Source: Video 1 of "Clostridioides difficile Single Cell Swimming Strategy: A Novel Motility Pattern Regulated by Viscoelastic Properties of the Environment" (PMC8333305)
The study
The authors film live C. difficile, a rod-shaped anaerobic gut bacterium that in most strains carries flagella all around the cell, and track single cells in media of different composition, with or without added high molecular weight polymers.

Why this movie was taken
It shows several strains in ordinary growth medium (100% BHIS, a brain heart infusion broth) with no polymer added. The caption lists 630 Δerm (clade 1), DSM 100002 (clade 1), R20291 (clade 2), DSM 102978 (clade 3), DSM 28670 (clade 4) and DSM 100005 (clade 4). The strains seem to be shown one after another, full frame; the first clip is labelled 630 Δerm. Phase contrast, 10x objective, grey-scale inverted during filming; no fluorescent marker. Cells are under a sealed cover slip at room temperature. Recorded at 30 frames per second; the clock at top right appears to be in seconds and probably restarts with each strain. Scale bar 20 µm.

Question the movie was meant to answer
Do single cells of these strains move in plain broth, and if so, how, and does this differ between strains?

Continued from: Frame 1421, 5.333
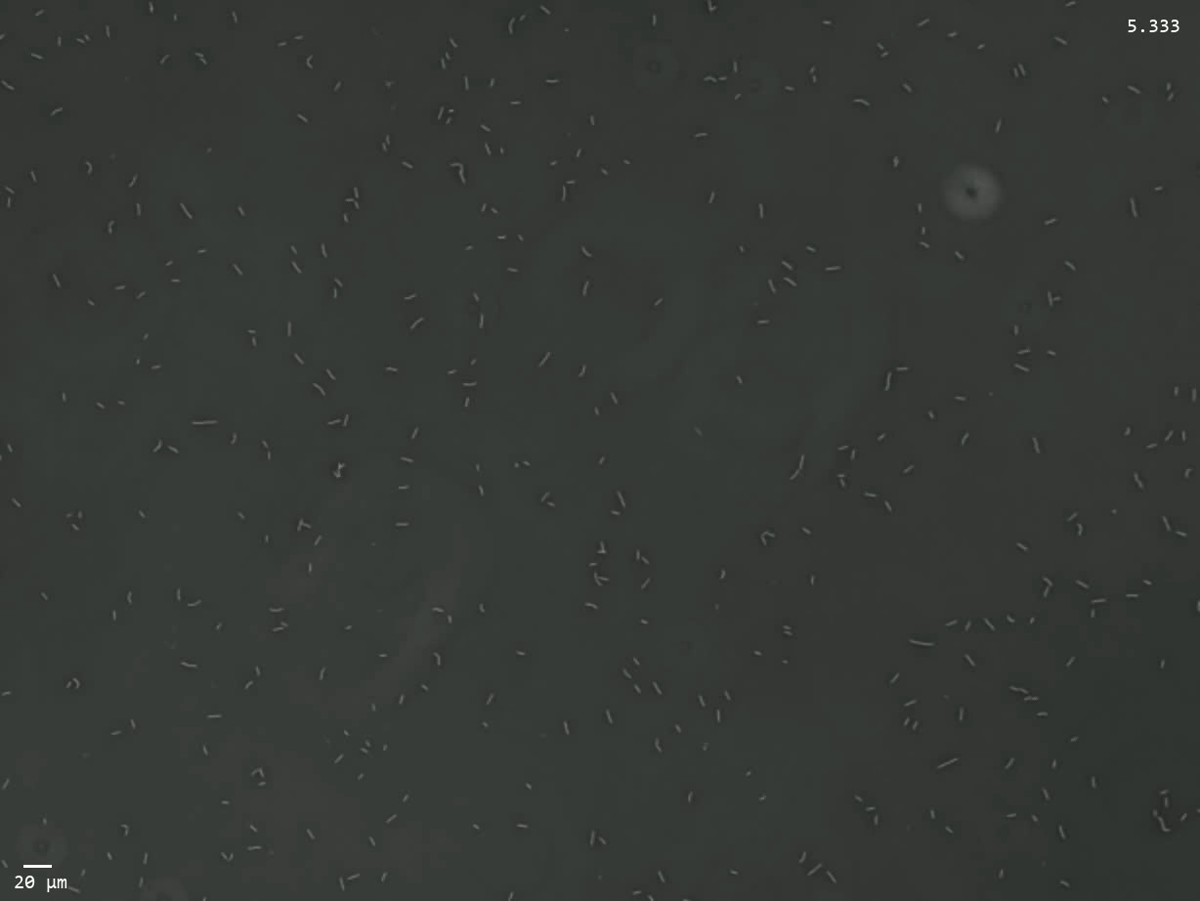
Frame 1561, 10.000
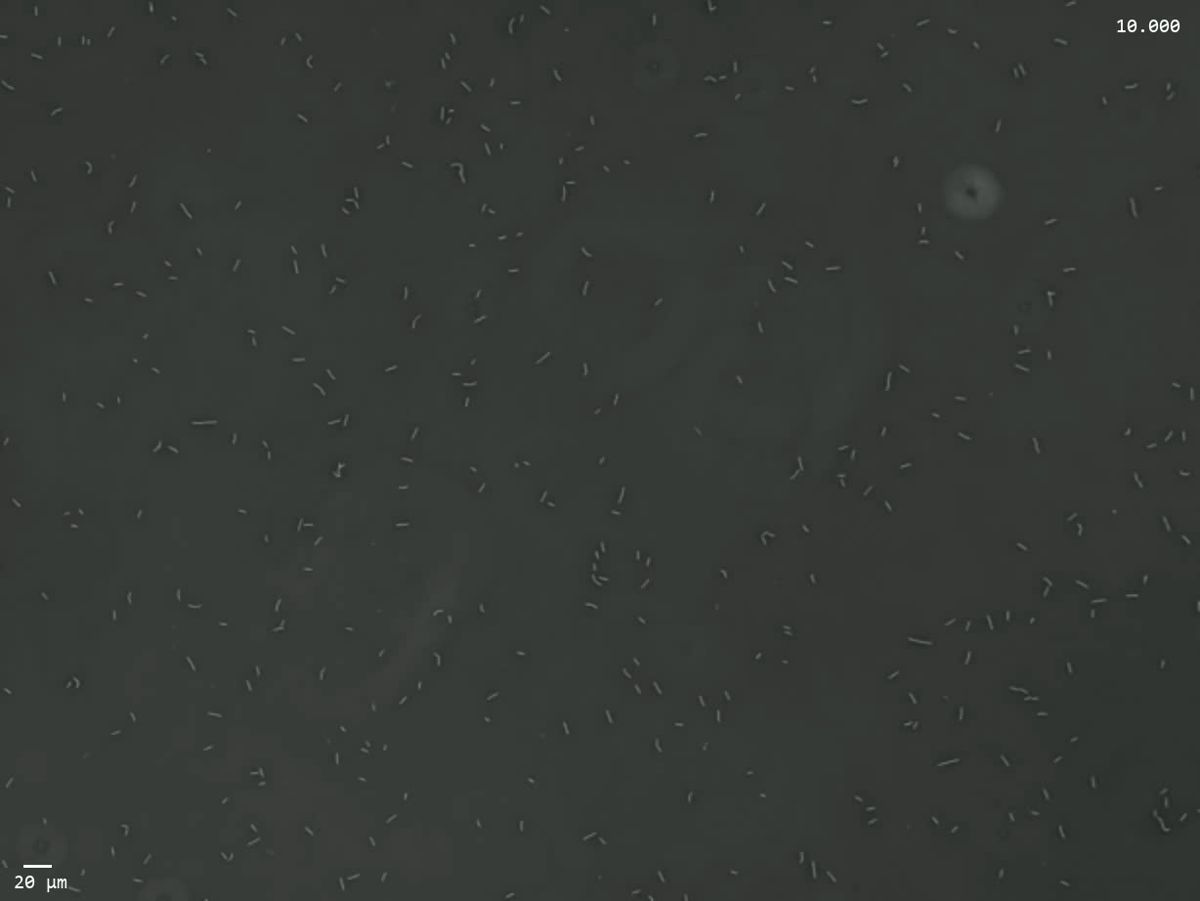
DSM 28670 still makes no headway: nearly five more seconds bring turning, but no run. Nearly every rod can be followed, and the loose ones shift typically by about 1 µm and at most by 3, while at 10 µm/s a swimmer would have gone about 47 µm.

The loose rods divide into those that only jitter and those that keep turning. Several well-separated rods swing by roughly 45 to 90 degrees, which thermal motion can explain for rods about 4 µm long, but around one in eleven of the well-resolved loose rods exceeds half a revolution and a few complete a whole one. Nine of the ten strongest turners go the same way. One longer rod turns progressively from one diagonal through upright to the other within its own few micrometres. Thermal turning reverses at random, so this persistence probably reports flagellar torque that produces no net thrust.

About three fifths of the rods, including most of the longest, change neither place nor angle and are probably held by the glass, so they say nothing about their motors. Out-of-plane tilting can mimic some turns, but not steady rotation through a revolution.

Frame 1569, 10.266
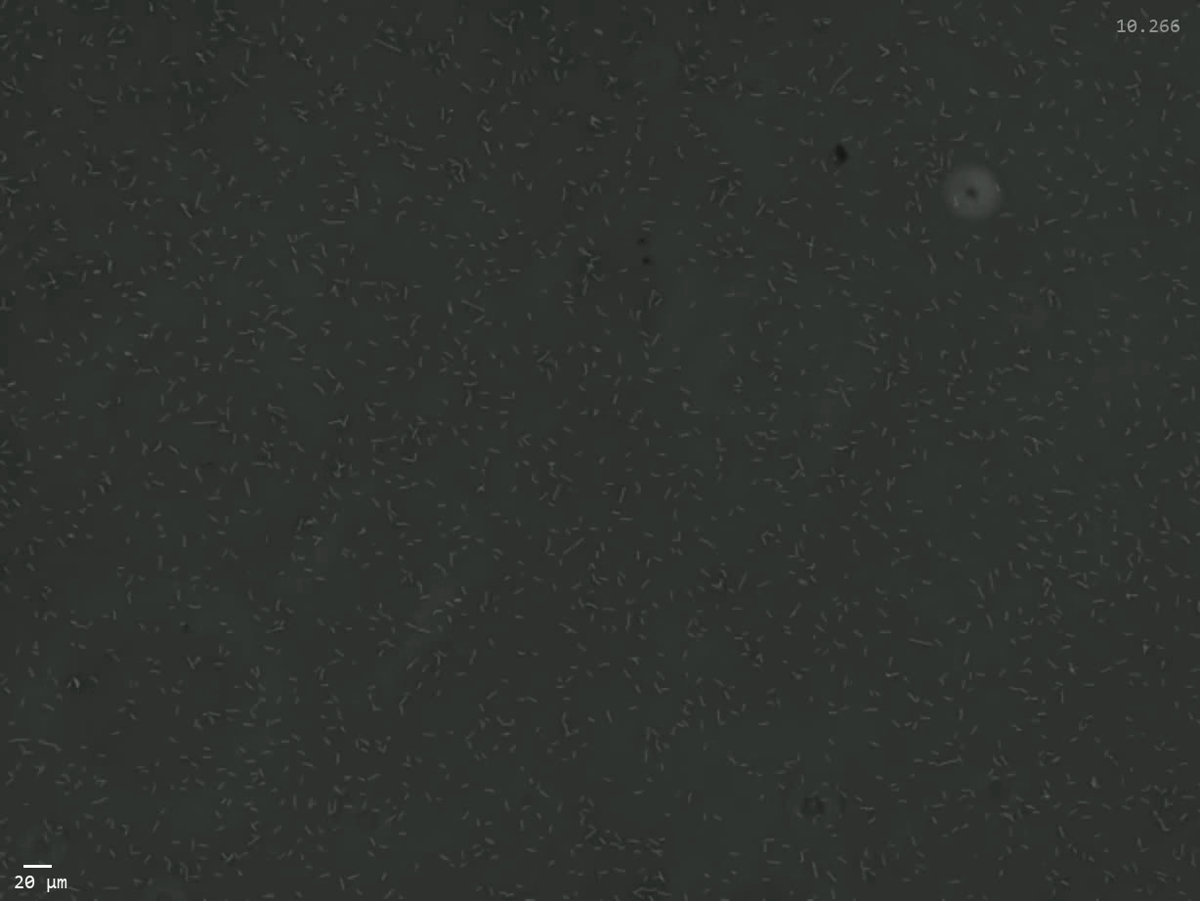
DSM 28670 leaves without any recognisable run, and its cells fade where they lie while a far denser population appears among them, so the sudden increase is a dissolve between clips and not division or arrival. By caption order the newcomers are probably DSM 100005, also clade 4, though no label confirms it yet. Most look like short, separate rods, but lingering DSM 28670 cells, including several long ones, make their length uncertain. Their motility is untested.

The turning of DSM 28670 was more than the chance extremes of a large population. Only about two fifths of its few hundred rods were loose enough to turn, and a few of those went through whole revolutions. For a 4 µm rod that is several times the thermal spread over the same seconds, so flagellar torque remains the better explanation.

A second clade 4 strain can show whether turning without travel is shared within the clade. Crowding will again make a few swimmers easier to miss, so only a path crossing many neighbours would be convincing evidence of swimming.

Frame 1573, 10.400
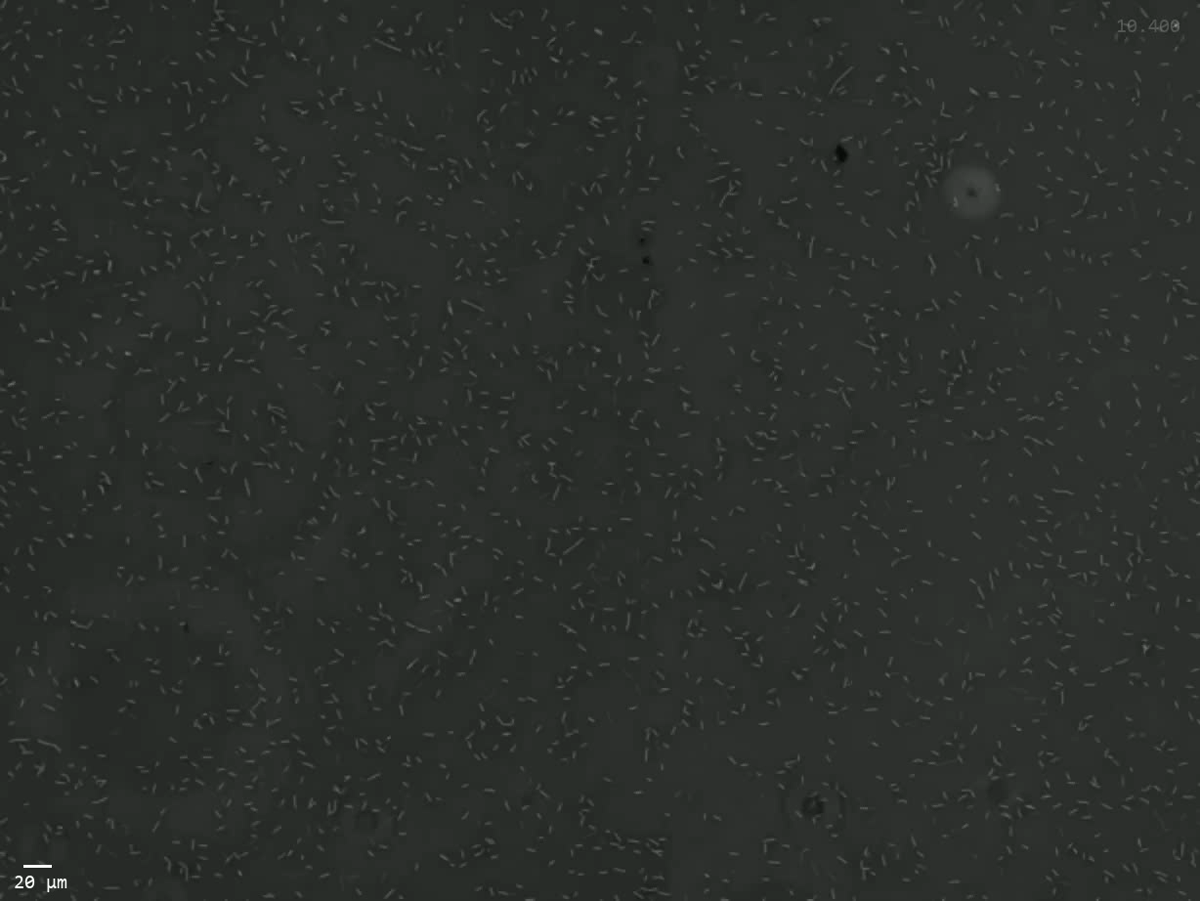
The incoming population, probably DSM 100005 (clade 4) by caption order, can now be seen nearly on its own as the last DSM 28670 cells fade, but it has not yet shown whether it swims. Its rods sharpen in place without changing position or angle. In only 0.13 seconds even a cell at 10 µm/s would move about 1 µm, and earlier clips seem to have dissolved in over a held opening image, so this stillness says nothing about flagella.

The clearer view settles some of the doubt about cell length. Most cells are short, separate rods, roughly 3 to 4 µm long and so a little shorter than those of DSM 28670; daughters probably separate promptly after division. Some of the long cells vanish with DSM 28670, but a few objects of around 10 to 14 µm strengthen and so belong to the new population, probably as undivided, touching or still-joined cells. These should diffuse and turn slowly, giving landmarks against which short rods can be judged despite the crowding.

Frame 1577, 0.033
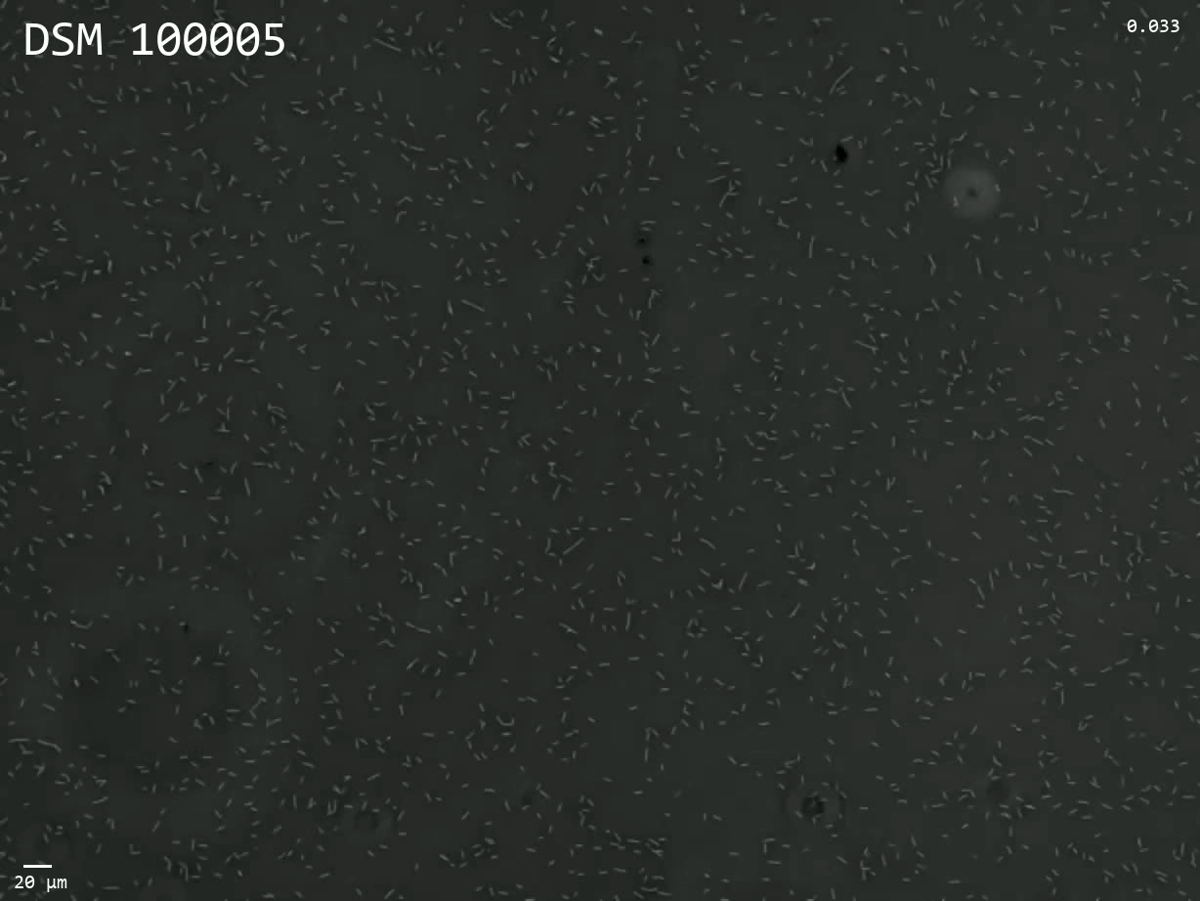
DSM 100005, a second clade 4 strain, is now confirmed by its label as the last population, and its cells have done nothing visible yet. The rods, V-shaped pairs and small groups keep their places and angles as the dissolve ends, but the restarted clock reads only 0.033 seconds, when a cell at 10 µm/s would have moved about 0.3 µm. Motility remains untested.

With DSM 28670 gone, the few objects of about 10 to 14 µm remain, so these undivided, touching or still-joined cells do belong to DSM 100005. Most of the population is short, separate rods pointing in all directions, with nearest neighbours typically about 5 µm apart and no large aggregates. Nearby cells should therefore not block swimming. Thermal motion would probably carry a free short rod only a few micrometres in the next eight seconds, whereas sustained flagellar thrust at 10 µm/s would take it past several neighbours.

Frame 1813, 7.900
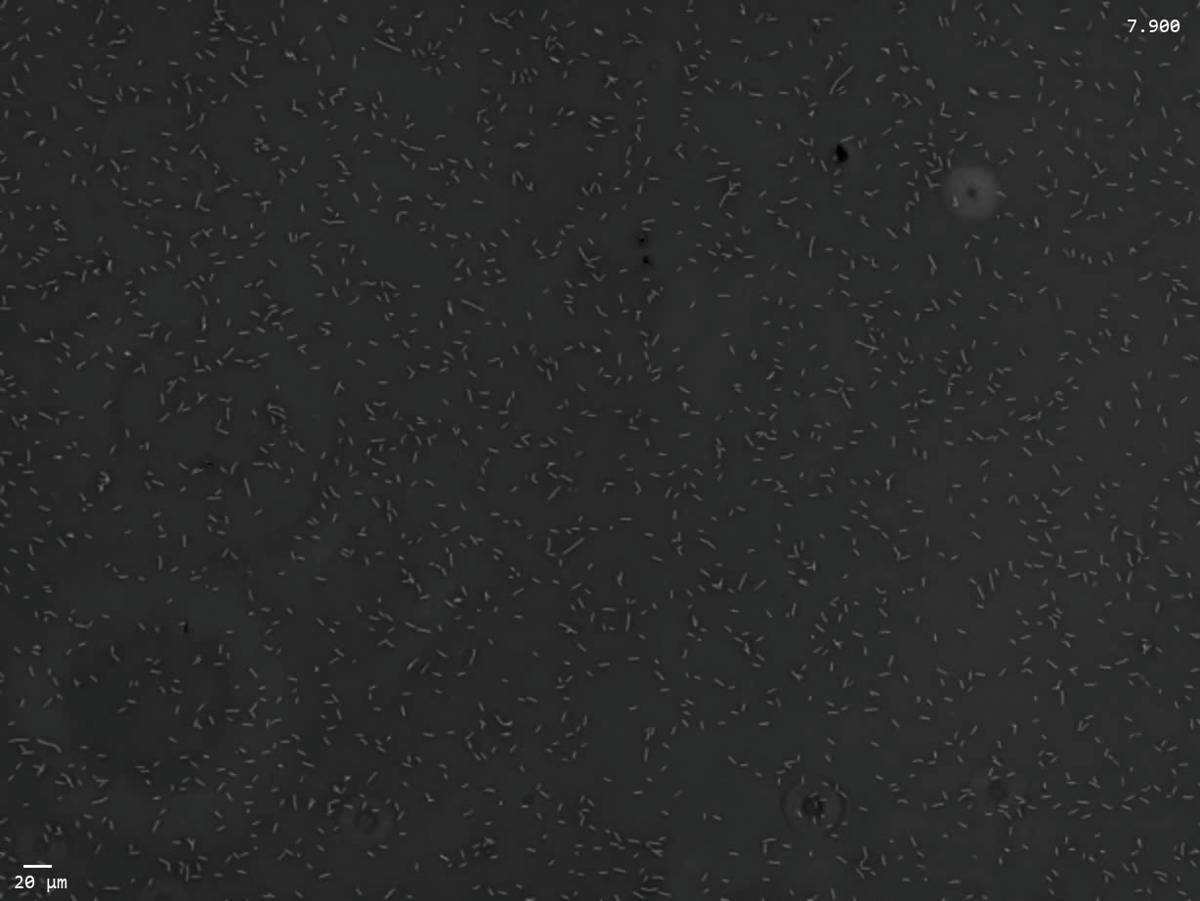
DSM 100005 also stays put, and mostly because its cells do not move at all: over nearly eight seconds about four fifths of the rods hold both place and angle to within a few tenths of a micrometre. Free rods this short would diffuse 2 to 3 µm, so these are probably attached to the glass. The long rods and the small groups beside them behave the same way, so their stillness cannot be put down to length.

The loose minority shifts by about 1 to 3 µm, as thermal motion predicts, and no cell runs, though at 10 µm/s it would have covered about 79 µm. Yet roughly one in six of the well-resolved loose rods turns beyond half a revolution, and several make a full one or more, most of them in the same sense. Thermal motion should give about 65 degrees, so flagellar torque is probable here too.

Both clade 4 strains now match, and all six strains contain rods that turn persistently without travelling. That favours flagella that work but gain no useful grip on thin broth. The movie itself contains no swimming control, so motors weakened by cooling or oxygen remain possible.

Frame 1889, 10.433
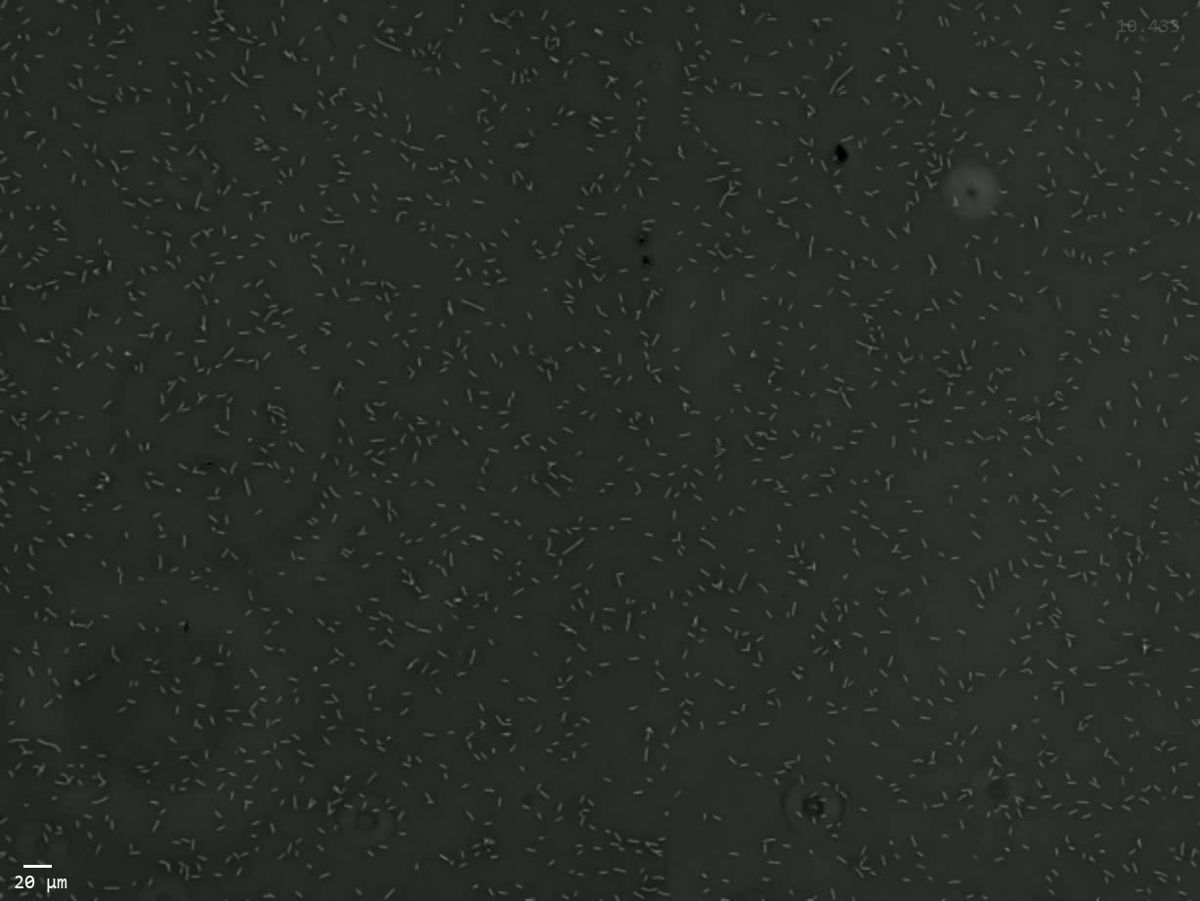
DSM 100005 reaches the end of its observation without a recognisable run. Over these two and a half seconds most of its rods stay fixed to within a few tenths of a micrometre, and the loose ones shift by no more than about 4 µm. A cell holding 10 µm/s would have covered about 25 µm, so brief swimmers become less likely. Very slow or back-and-forth propulsion could still hide within thermal jiggling.

A few loose rods again turn by around half a revolution, but too briefly here to add much to the evidence for torque. Attached rods, whatever their length, remain uninformative about their motors.

So none of the six strains, across four clades, shows sustained swimming in plain broth. What differs between strains is how many cells are loose: nearly all in 630 Δerm and R20291, but only a minority in the other four. What they share is a fraction of loose rods that turn persistently on the spot. Shared turning without travel points to motors that run but win little thrust from thin broth. If the same cells ran once polymer was added, the surrounding fluid would be implicated directly.

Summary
C. difficile swims when membrane motors spin its flagella against the surrounding fluid. At this scale, travel stops almost at once when thrust stops, so useful swimming should show up as paths many body lengths long. None was recognised in 630 Δerm (clock 0.033–10.433), DSM 100002 (0.033–10.300), R20291 (0.066–10.333), DSM 102978 (from 0.100), DSM 28670 (seen to 10.266) or DSM 100005 (0.033–10.433). Loose rods typically shifted by 1–3 µm, close to thermal diffusion, while a cell holding 10 µm/s would have covered 50–100 µm. Yet the flagella are probably at work: in every strain some loose rods turn steadily in one sense, through whole revolutions, far beyond thermal turning. DSM 102978 and R20291 show this best. Nearly all 630 Δerm and R20291 cells are loose, whereas half to two thirds of the cells in the other four strains do not move at all over about nine seconds and are probably attached to the glass. The 630 Δerm population is carried about 6 µm by a slow shared flow; loose cells elsewhere drift by 1.5 µm or less. The sudden changes in cell number were dissolves between strains.

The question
In plain broth, single cells of these six strains jiggle, and some spin on the spot, but none is seen to travel by swimming. The movie answers "do they move, and how?" fairly clearly for loose cells. Strains differ in how many cells are loose and in how often rods spin, but not in travel. Attached cells test nothing. R20291 is the hardest to read for individuals because it is crowded. The companion movies supply the missing control: with 2% PVP, about a third of tracked R20291 cells, a quarter of DSM 102978, a tenth of DSM 100005 and a few per cent or less of DSM 28670 and DSM 100002 move more than 8 µm within two seconds, as do over half of 630 Δerm cells in 3.6% PVP. In plain broth essentially none do. These are separate preparations, but they make absent flagella or dead motors a poor explanation and implicate the fluid. Later work from other experiments also reports that long runs need added elasticity from PVP or mucin (PMC10098170).

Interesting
First, spinning without travel, for instance in DSM 102978 between 0.100 and 7.966, at up to more than 100 degrees per second. I think flagella around the cell turn but do not form a bundle that pushes, so their forces leave a torque and little thrust. Confidence is high that the turning is driven, moderate for the missing bundle. Labelled filaments, filmed while polymer is added, and a motor mutant as control, would test it.

Second, R20291 rods that complete a revolution do so mostly in one sense. Flagella turning in a fixed direction beside the glass could cause this; confidence is low to moderate. Focusing on the upper and lower glass should reverse the sense if the surface is responsible.

Third, attachment differs: 630 Δerm and R20291 stay almost entirely loose, while most DSM 100005 and DSM 100002 cells are held, short and long alike. Pili, surface proteins or flagella could bind the glass, but slide preparation and culture age could also differ. I am confident of the difference, not of a strain effect. Growth-matched cultures on coated and uncoated glass would test it.

